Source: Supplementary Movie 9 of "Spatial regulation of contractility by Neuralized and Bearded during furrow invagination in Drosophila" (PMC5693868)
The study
The authors film living early Drosophila embryos during gastrulation, when the ventral (mesoderm) cells form a furrow. They change actomyosin contractility in the mesoderm or in the ectoderm and test what this does to cell shape and to the furrow.

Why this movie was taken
It tests a change made only in the ectoderm. The embryo is Tom>RhoV14: a constitutively active form of Rho1, known to raise actomyosin contractility, is expressed from regulatory sequences of Tom, a gene repressed by Snail in the mesoderm. Single panel, ventral view. White/grey is the membrane marker Gap43-Cherry; red lines are computer-drawn outlines of segmented, tracked cells; blue marks tracked central mesoderm cells. MyoII-GFP was probably also present but is not shown. Spinning-disk imaging at 22 °C. The printed clock is in minutes, from -15' to 50', about 1 min per frame; t = 0 is the onset of apical constriction. No scale bar; the exact focal plane is not stated.

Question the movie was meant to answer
When active Rho is expressed in the ectoderm, how do the central mesoderm cells and the ventral tissue behave over time?

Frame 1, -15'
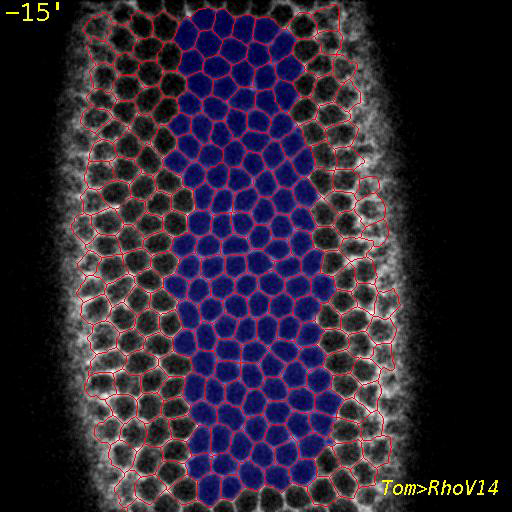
This is the ventral epithelium of a Drosophila embryo around the end of cellularisation, when membrane has partitioned the nuclei into a single-layered sheet. In normal embryos, Twist and Snail specify a ventral mesoderm about 18 cells wide. Its central cells recruit apical myosin II through Fog and T48 signalling, RhoGEF2 and Rho1, and actomyosin pulls on adherens junctions to shrink the apices. Because tension is transmitted along the embryo's length, these cells narrow mainly across the midline and then fold inward, while neighbouring lateral mesoderm stretches and ectoderm moves ventrally. Here, active Rho1 should raise contractility in the ectoderm while Snail keeps the mesoderm free of the transgene. The experiment asks whether mesoderm that should have its own motor intact can still constrict and invaginate against a stiffer or pulling neighbour.

At -15', the tissue looks mechanically quiet: Gap43-Cherry outlines compact polygons of similar size, without consistent elongation or a furrow. The tracked central mesoderm is about five to seven cells wide, depending on the level, and resembles its neighbours. Given the mesoderm's usual width, most flanking cells here are probably lateral mesoderm, with Rho-expressing ectoderm largely beyond the curved edges. Any effect of the transgene is not yet evident.

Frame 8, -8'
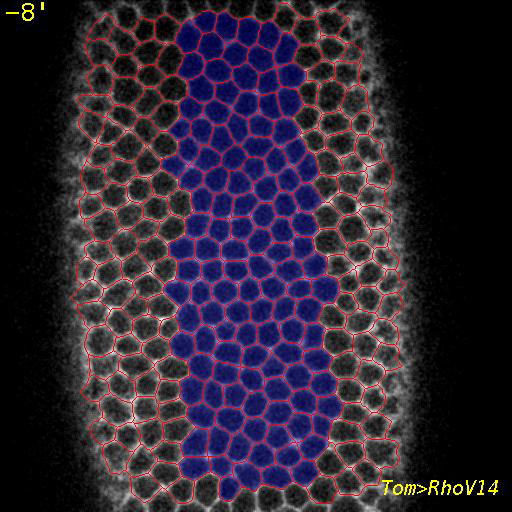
The ventral epithelium stays mechanically balanced for these seven minutes, with no sustained apical constriction and no fold. The central mesoderm cells keep their neighbours, their near-isotropic outlines and a strip about as wide as before. Individual apices change shape slightly, but the changes do not build up in one direction or spread to adjacent cells. This fits a sheet finishing cellularisation. In normal embryos, Twist targets such as Fog and T48 are still accumulating at this stage, and apical myosin has not yet become a persistent, tissue-wide contractile network.

The flanking cells do not visibly shrink or drag the mesoderm apart either. Active Rho1 may still be too scarce in the ectoderm, or both sides may already be pulling equally without displacing the tissue; outlines alone cannot separate these, because they report shape rather than tension. What they do show is that the mesoderm approaches constriction without obvious prior deformation.

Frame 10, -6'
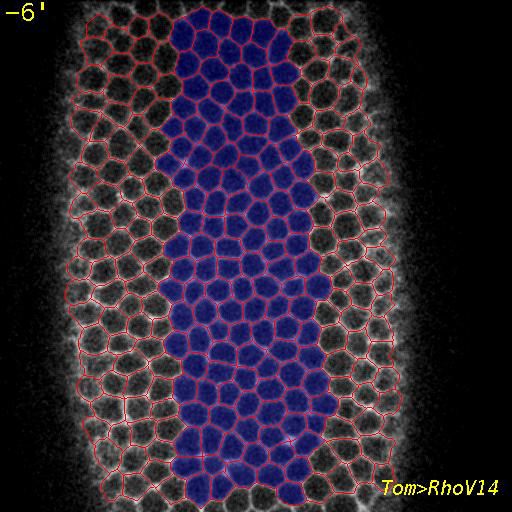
The ventral epithelium is still mechanically balanced: over these two minutes the central mesoderm neither constricts nor widens. Its cells keep their neighbours and near-isotropic apices, while the mesoderm and the flanking cells on both sides shift together by about a quarter of a cell diameter. A stronger pull from one flank should stretch some cells and compress others, so this shared movement is more likely a slight roll or drift of the embryo than a response to active Rho1.

Gap43-Cherry shows membrane shape, so myosin may already be assembling without changing it. Probably any apical contractions are still too weak, brief or poorly coordinated to ratchet the apices smaller. The mesoderm thus remains undeformed about six minutes before constriction, giving a clean baseline for judging whether it can later narrow against the ectoderm.

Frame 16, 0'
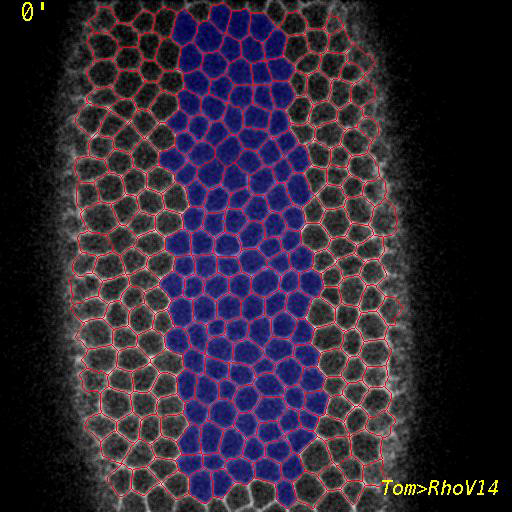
Apical constriction in the central mesoderm is only just starting, and it is uneven from cell to cell. Some apices are now clearly smaller than their neighbours, which stay broad, so the central cells look more varied than at -6'. The strip has narrowed across the midline by only about 5–10% at several levels, mostly in the last few minutes. Its cells keep their neighbours, show no common elongation along the embryo and have not begun to fold.

This mixture fits the first actomyosin pulses, which in normal embryos begin cell by cell before Fog signalling and junctional coupling unite them. Probably Rho1 and myosin are now acting in the mesoderm, but the scattered sizes alone cannot prove it.

The strip's borders edge inward and the flanking cells broadly follow, without obvious stretching. Active Rho1 in the ectoderm has therefore not visibly prevented this early narrowing. Whether it resists the stronger, sustained pull still to come remains open.

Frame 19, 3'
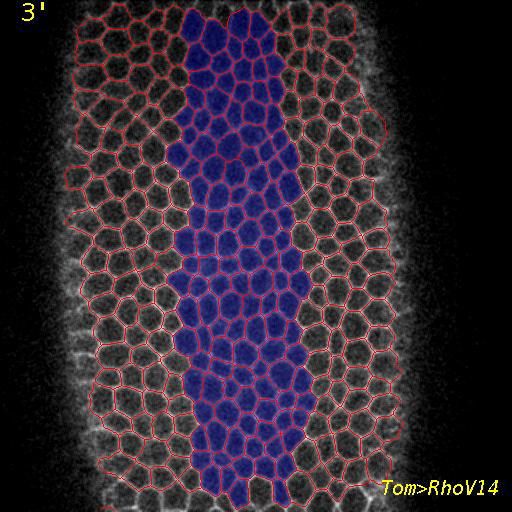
The central mesoderm has moved from scattered contractions to sustained narrowing across the midline. Over three minutes its strip loses about 12–15% of its width at most levels, steadily and faster than before 0', while its length along the embryo hardly changes. Many apices are now slightly longer than wide. The same neighbours remain in contact, so the strip narrows by cell shape change, not intercalation. This is the direction of normal mesoderm constriction: apical actomyosin probably now pulls through junctions, with tension along the embryo limiting shortening on that axis.

Constriction is still uneven, with small apices beside broad ones, as expected if cells ratchet at different times. There is no furrow.

Both borders move inward and the flanking cells follow without consistent stretching, so the surrounding tissue still yields. Active Rho1 in the ectoderm has not blocked early constriction; any resistance may be too weak or too distant to show yet.

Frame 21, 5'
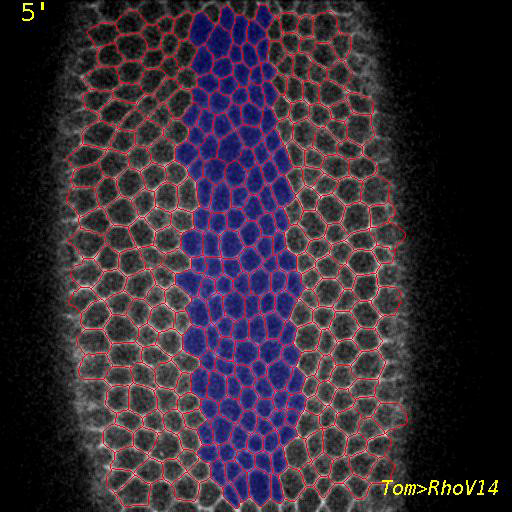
The central mesoderm keeps constricting and speeds up: its strip loses about another 11–15% of its width in two minutes at most levels, as much as in the previous three. Cells keep their neighbours and nearly their positions along the embryo, where the tissue shortens by only about 2%, so narrowing still comes from apical shape change, mainly across the midline, and more apices are now longer than wide. Apical actomyosin is probably becoming more persistent and ratcheting more cells, but broad apices persist beside small ones, so the network is not yet pulling them uniformly. There is no furrow.

Both borders advance by similar amounts, and flanking cells several rows away move inward at least as far, without being stretched. More cells also come into view at the lateral margins, consistent with tissue sliding round from the sides. The flanks are therefore still supplying tissue to the shrinking mesoderm. Active Rho1 in the ectoderm has not stopped constriction, but it could be slowing it: a wild-type embryo filmed in the same study had lost about a third of its strip width by 5', against about a quarter here. One embryo of each cannot separate this from normal variation. Folding, which needs greater displacement, is the harder test.

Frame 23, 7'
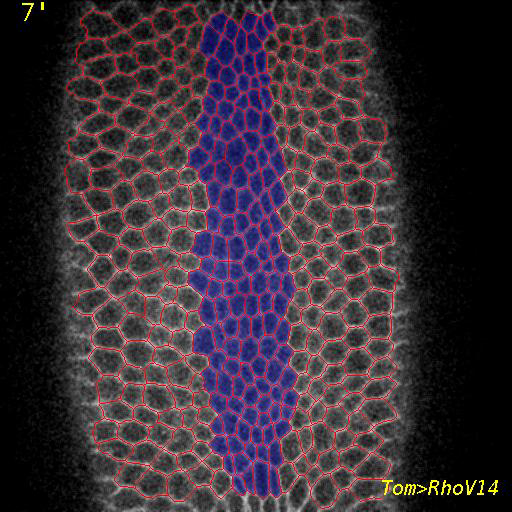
The central mesoderm is constricting somewhat faster, so its motor is still strengthening or meeting little resistance. Its strip loses about 15–19% of its width at most levels in two minutes, spread over both minutes, while shortening only about 4% along the embryo. Most neighbours stay together and more apices become slender along the embryo, as expected if increasingly persistent apical actomyosin pulls against tension that limits shortening on that axis. Some broad apices persist among the small ones, and the sheet shows no clear fold.

The flanks supply this shrinkage. Cells about three rows outside the strip move inward slightly further than its border on both sides, so the rows between are not stretched and narrow a little. Normally, lateral mesoderm stretches as the centre constricts, but probably later than this. The nearby tissue therefore still yields; a strongly contracting ectoderm should hold these cells back. Active Rho1 may not yet be effective, or may resist beyond the visible flank.

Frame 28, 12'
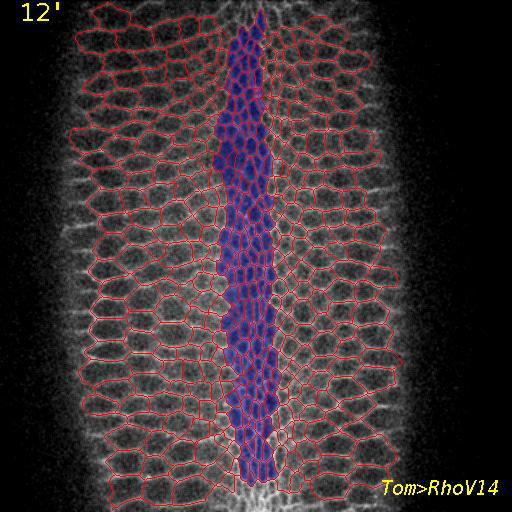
The central mesoderm keeps constricting strongly: its strip loses about 40–45% of its width in five minutes at most levels, at a nearly steady pace. The tissue now also shortens along the embryo, by about 12% in the strip and equally in both flanks, so tension on that axis limits shrinkage without preventing it. Cells stay largely beside their neighbours and become small and slender along the embryo, so apical shrinkage still drives the narrowing. Probably persistent apical myosin now couples nearly all of them. The two or three rows just outside also shrink, so the contractile domain is probably wider than the tracked strip.

The flank no longer simply follows. Farther out, cells elongate toward the midline, as if pulled by the contracting centre against tissue that gives way more slowly. This lateral stretching, absent at 7', also occurs in normal gastrulation, so it is not by itself a sign of active Rho1. It would, however, be the place to see added ectodermal resistance.

Constricted apices remain visible along the whole strip without a clear fold, so constriction succeeds here but invagination is not yet shown.

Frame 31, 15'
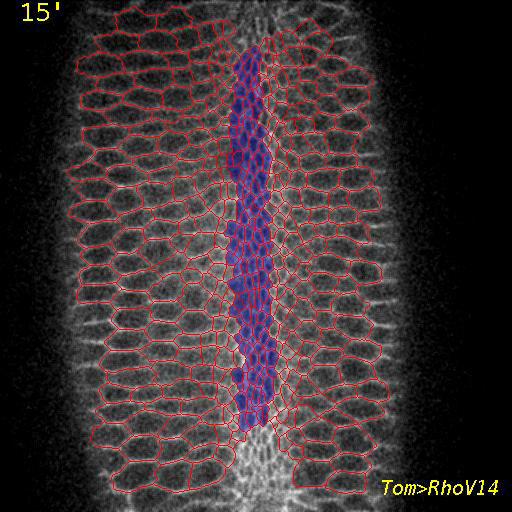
The central mesoderm keeps constricting, but the pace is easing. Its strip loses about 20–25% of its width in three minutes at most levels, somewhat less per minute than before. Cells keep their order and remain slender, and the tissue shortens by a further 5% or so along the embryo. The strip looks much shorter than that mainly because end cells drop out of tracking; just beyond its end, untracked mesoderm is also tightly constricted.

Shrinkage is now strong in the rows outside the strip. On one side, a large flank cell moves toward the midline further than the strip's border does, roughly halving the band of small apices between them. Probably apical myosin is now acting in this wider mesoderm too. Farther out, cells remain stretched toward the midline, so the flank still yields while under pull.

The apices remain at the surface without a clear fold. A wild-type embryo filmed in the same study starts to furrow by about 7' and has brought its lips together to a slit by 10'–13', so the step from constriction to invagination is late here. Ectodermal tension is one candidate, but embryos vary and outlines do not show force, so this is a guess.

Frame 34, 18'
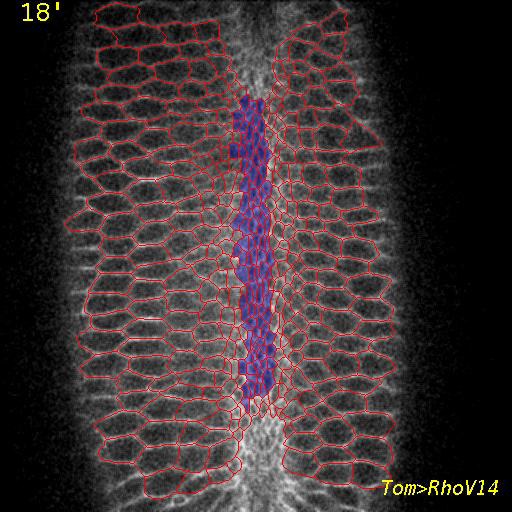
The central mesoderm is still constricting but slowing, as though its pull is approaching balance with the resistance around it. At most levels its strip loses about 16–21% of its width in three minutes, a little less than before, and most of that comes in the first minute; dropped edge cells may account for part of it. The remaining apices are small and slender along the embryo. Both ends of the strip lose tracked cells, so its apparent shortening is misleading: the tissue itself shortens by only 1–2%.

The flanks have not recoiled. Their outer cells stay stretched toward the midline and keep moving inward almost as fast as before, and small apices persist beside the strip. Sustained stretch fits continued pulling, but does not show whether active Rho1 has stiffened the ectoderm; apices nearing their minimum size would also slow narrowing.

Central apices remain in view without a closing furrow. Beyond one end, the midline has darkened between brighter sides, possibly a shallow dip leaving the focal plane. Constriction is therefore well advanced while internalisation lags, strengthening the case for a delay without establishing its cause.

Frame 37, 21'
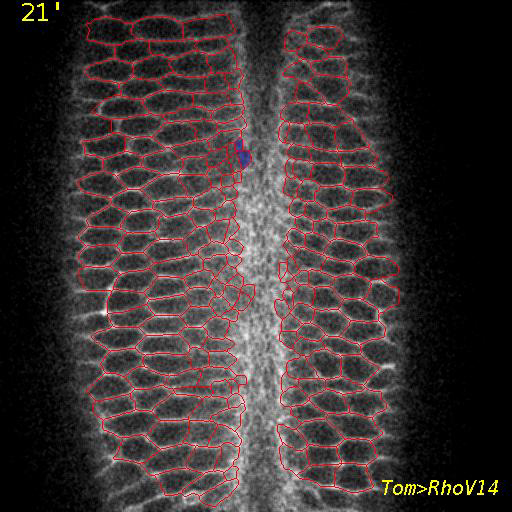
The mesoderm has gone from constricting to bending: over these three minutes its midline sinks into a shallow groove. The marked cells drop out of tracking from both ends toward the middle, leaving a band of densely packed, unresolved membrane. Lost tracking alone would not prove folding, but the midline then darkens, most at the end where I suspected a dip at 18' and faintly at the other, as the floor leaves the focal plane. The central stretch still shines, so it is probably shallower there.

The band is somewhat wider than the tracked strip was, so the constricted rows beside it are probably going down too. Myosin-driven apical tension now seems to have overcome the sheet's resistance to bending.

The flanks keep converging, each by roughly a third to a half of a cell width, about as fast as before: small cells line the lips, outer cells stay stretched toward the midline, and the groove remains open. Their earlier shortening along the embryo has stopped and turned into a slight lengthening, about 1–2%. Active Rho1 in the ectoderm has therefore not prevented initial inward bending. Whether the flanks yield enough for full internalisation and closure is now the question.

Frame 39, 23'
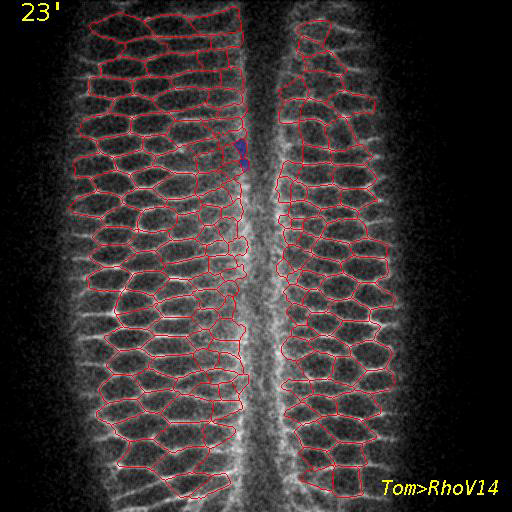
The mesoderm's shallow groove is now deepening along its whole visible length, so apical constriction has been converted into sustained inward folding. The dark floor spreads along the midline from the end that sank first. The central stretch, still bright at 21', dims by 23' and leaves bright lips where membranes turn inward, so it was later to fold rather than unable to.

The mouth narrows modestly through the middle, and outer flank cells advance toward the midline by a fraction of a cell width, bringing more cells into view at one margin. Some small lip cells are lost from view, probably as they pass over the edge. The flanks are therefore still supplying tissue, though many outer cells remain stretched toward the midline.

Active Rho1 in the ectoderm has not stopped the fold from deepening, although it could still be slowing it; closure remains untested. The two remaining marked cells sit on one lip, so they no longer report on the central floor.

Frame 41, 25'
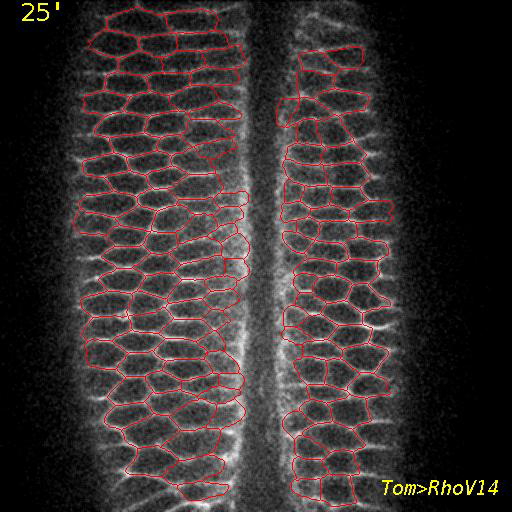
The mesoderm is now being internalised, because surface tissue is rolling over the lips into the fold. Cells in both flanks move toward the midline by roughly a quarter to a third of a cell width, continuing through both minutes, yet the mouth barely narrows. The missing surface is at the lips: many small, constricted cells there disappear, and broader flank cells come to lie closer to the edge. Some outlines are lost to tracking, but the coherent advance of the cells behind them supports real inflow. The floor has darkened along the whole midline, so the late central stretch has caught up.

Probably the sinking mesoderm pulls its attached neighbours inward, while shortening of the constricted cells may help deepen the fold. The last marked cells have gone, so the floor itself is no longer followed.

Many flank cells remain stretched toward the midline, still consistent with tension, but they advance. Active Rho1 in the ectoderm has therefore not blocked this inflow; slowing remains possible, and closure is still ahead.

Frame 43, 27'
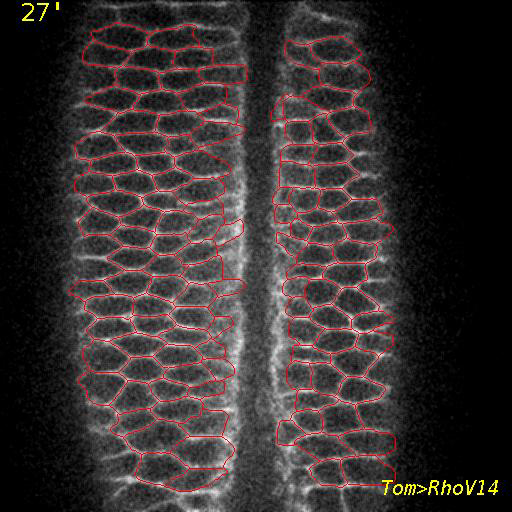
The mesoderm is still being drawn inside, but the fold is not closing. On both sides, flank cells advance toward the midline by a fraction of a cell width, with further lip cells lost and new cells coming into view at one lateral margin. The lips themselves stay about as far apart, so tissue probably rolls over them rather than zipping the edges together. The floor, which had been darkening, now changes little.

Some inner flank cells, clearest toward one end, lengthen toward the midline as they advance, because their inner edges move further than their outer ones. This suggests that the invaginating mesoderm is pulling faster than the outer tissue can follow, although curvature at the lip also distorts apparent shape. Meanwhile the flanks lengthen along the embryo by about 3% in two minutes, a movement that has crept up since about 20' and may be the start of germband extension.

The wild-type embryo of the same study had closed most of its furrow to a slit by 13'. The open mouth therefore strengthens the case for delay, and resistance from Rho-activated ectoderm is a plausible cause. Outlines cannot show that tension directly; what they show is that inflow continues so far without closure.

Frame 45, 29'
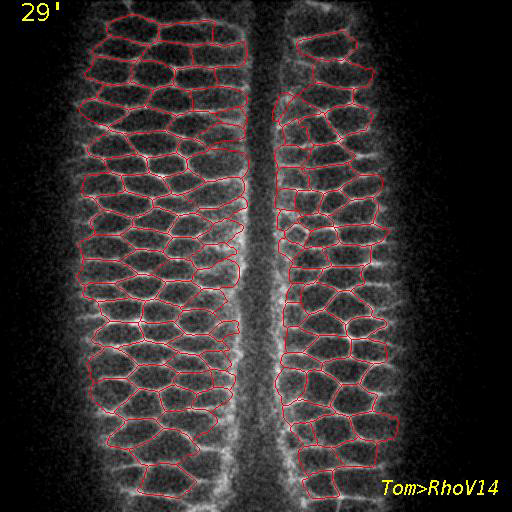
The mesoderm still lies inside an open mouth, and flank tissue still moves toward it. Flank cells keep moving in, by up to about a quarter of a cell width on the faster side and less on the other. Toward one end, the bright strip of turning membrane beside the lip is consumed, so broad flank cells now sit directly at its edge. Their loose, rounded inner outlines fit apices bending over the lip. The mouth does not narrow and may even open slightly at the opposite end, and the floor gets no darker, so inflow leads neither to closure nor to a visibly deeper fold.

Extension along the embryo is speeding up: cells near opposite ends of each flank separate by about 4% in two minutes, against about 3% in the two before. I see no clear neighbour exchange. In normal embryos germband extension begins during or soon after furrowing, so this is probably its early phase, although pull from outside the view is also possible. Active Rho1 in the ectoderm has therefore not frozen the flanks, but whether their tension is delaying closure remains open.

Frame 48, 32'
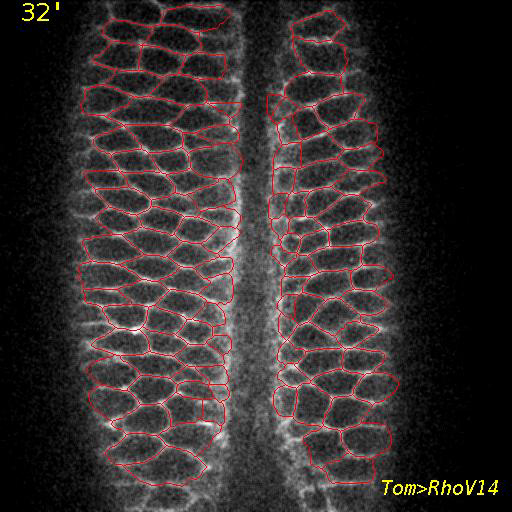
The ventral tissue is now extending along the embryo more than it is folding. In both flanks, cells near opposite ends separate by about another 8–9% in three minutes while those between stay roughly in place, faster than before. This strengthens the case for early germband extension, in which planar-polarised myosin drives ectodermal intercalation in normal embryos, helped by pull from the posterior midgut. Some cells lengthen along the embryo, but I cannot establish neighbour exchange, so passive stretching may contribute.

Internalisation, by contrast, has stalled and may be starting to reverse. Many of the same cells still line the lips, and outer flank cells edge inward without driving much tissue over the edge. Between the lips, the floor has stopped darkening and its Gap43-Cherry signal rises by roughly 10–20% through the middle, while the ends stay dark; this fits a floor that is beginning to come up there, though the change is still small. The mouth stays open and, through part of its length, is slightly wider. Both lips shift sideways together, probably as the embryo rolls. Active Rho1 in the ectoderm thus leaves extension possible; its tension could be opposing closure, although a weakening mesodermal pull would look similar.

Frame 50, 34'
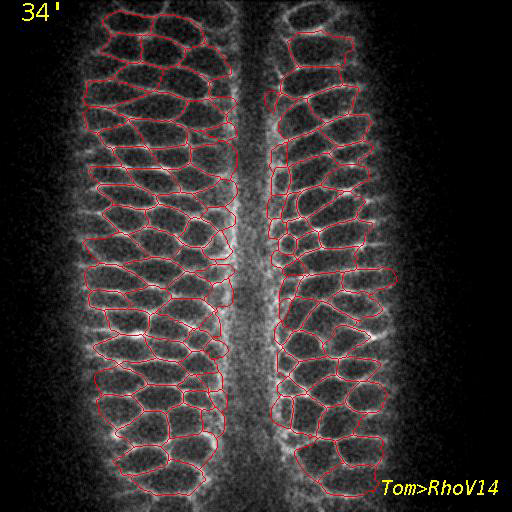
The fold is beginning to reverse in its middle, while the ventral tissue keeps extending along the embryo. The floor between the lips brightens by a further 10–25% through the middle, continuing the small rise seen by 32', whereas the ends stay dark. Gap43-Cherry in the flanks stays equally bright, so the membrane there is probably coming back toward the focal plane. No apices can be resolved in it yet, so some blur from the rolling lips could contribute.

In both flanks, cells near opposite ends separate by roughly another 5% over these two minutes, about as fast as before. Outer flank cells also move toward the midline by about a tenth to a sixth of a cell width, but the lips hardly shift, so the flanks mostly become narrower and longer rather than feeding the fold. That convergence fits germband extension better than a simple lengthwise pull, although stretched tissue also narrows; most neighbours I can follow stay together, so intercalation is not shown.

The mouth does not clearly narrow. Rho-activated ectoderm may be holding the lips apart and pulling the floor up, or the mesoderm may no longer pull hard enough; the persistent gap and rising floor fit either.

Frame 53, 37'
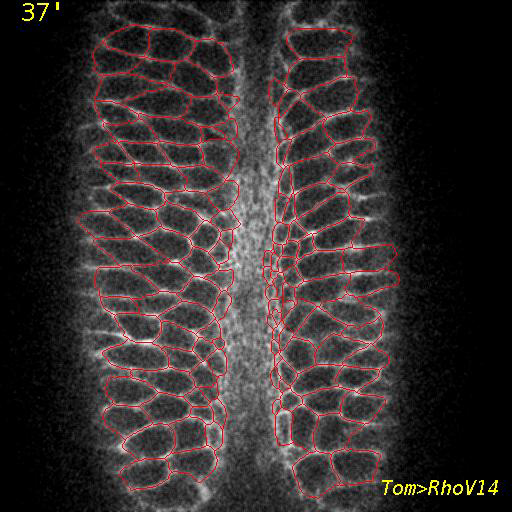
The mesodermal fold is now clearly reversing: its floor is rising back toward the surface. Over three minutes the Gap43-Cherry signal between the lips keeps brightening, faster than before and most through the middle, while both ends stay darker. On one side, a chain of very small apices appears along the lip between 36' and 37', where broader cells met the groove before. The flank cells behind them advance by only about a sixth of a cell width, so these are probably constricted cells returning over the lip, and the slight local narrowing of the mouth is not closure. A shift in focus or embryo roll could contribute, but does not easily explain brightening confined to the middle.

The flanks still extend about 5% along the embryo, somewhat more slowly. Tension in the Rho-activated ectoderm, perhaps added to by extension, could be pulling the mesoderm back out; fading mesodermal pull would also do this. Either way, the ectoderm's influence is not limited to slowing entry, because the fold itself is not stable.

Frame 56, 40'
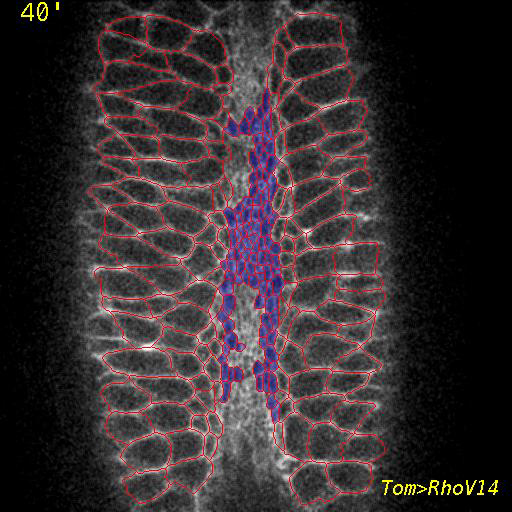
The mesoderm is coming back to the surface: the fold is undoing itself. As the floor rises between the lips, Gap43-Cherry changes from diffuse haze to resolvable outlines. A few apices emerge at 38', a sheet several cells wide through the middle by 39', and one reaching toward both ends by 40'. Returning outlines, recognised again as central mesoderm, make a focus shift alone unlikely, although broken tracking cannot prove each cell's identity. Internalisation from 25' was therefore reversible.

The apices emerge still small and densely packed, so unfolding does not require them to re-expand, although myosin tension could still have dropped. Constriction is thus separable from stable invagination here.

The broad flank cells hardly retreat, so the floor rises without the lips being pulled far apart. Continued extension of about 5–6% along the embryo may help flatten it. Excess tension in Rho-activated ectoderm remains the plausible cause, but is not directly shown.

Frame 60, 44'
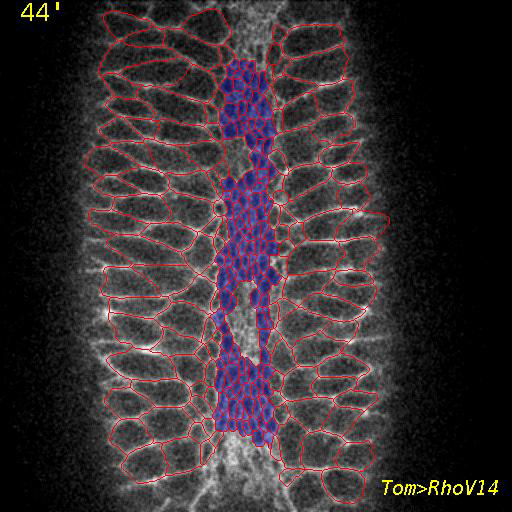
The mesoderm keeps returning to the surface, and eversion now reaches most of the visible midline. The middle came up first. A patch toward one end joins it by 41'–42', one toward the other end from 42', and both grow until the strip has only two hazy holes, where the floor is probably still lower or simply unresolved. Beyond the tracked cells at one end, the formerly dark midline also brightens, as expected if the floor is rising there too.

The returned apices stay small and packed five to seven across. A few may be slightly broader, but there is no general relaxation, so the mesoderm probably retains some apical contractility without holding a fold.

The lips barely move apart, and many flank cells remain long toward the midline, consistent with sustained tension across the flattened sheet. The flanks still extend about 8% along the embryo, much as before. Rho-driven ectodermal tension remains the leading explanation, with extension possibly contributing.

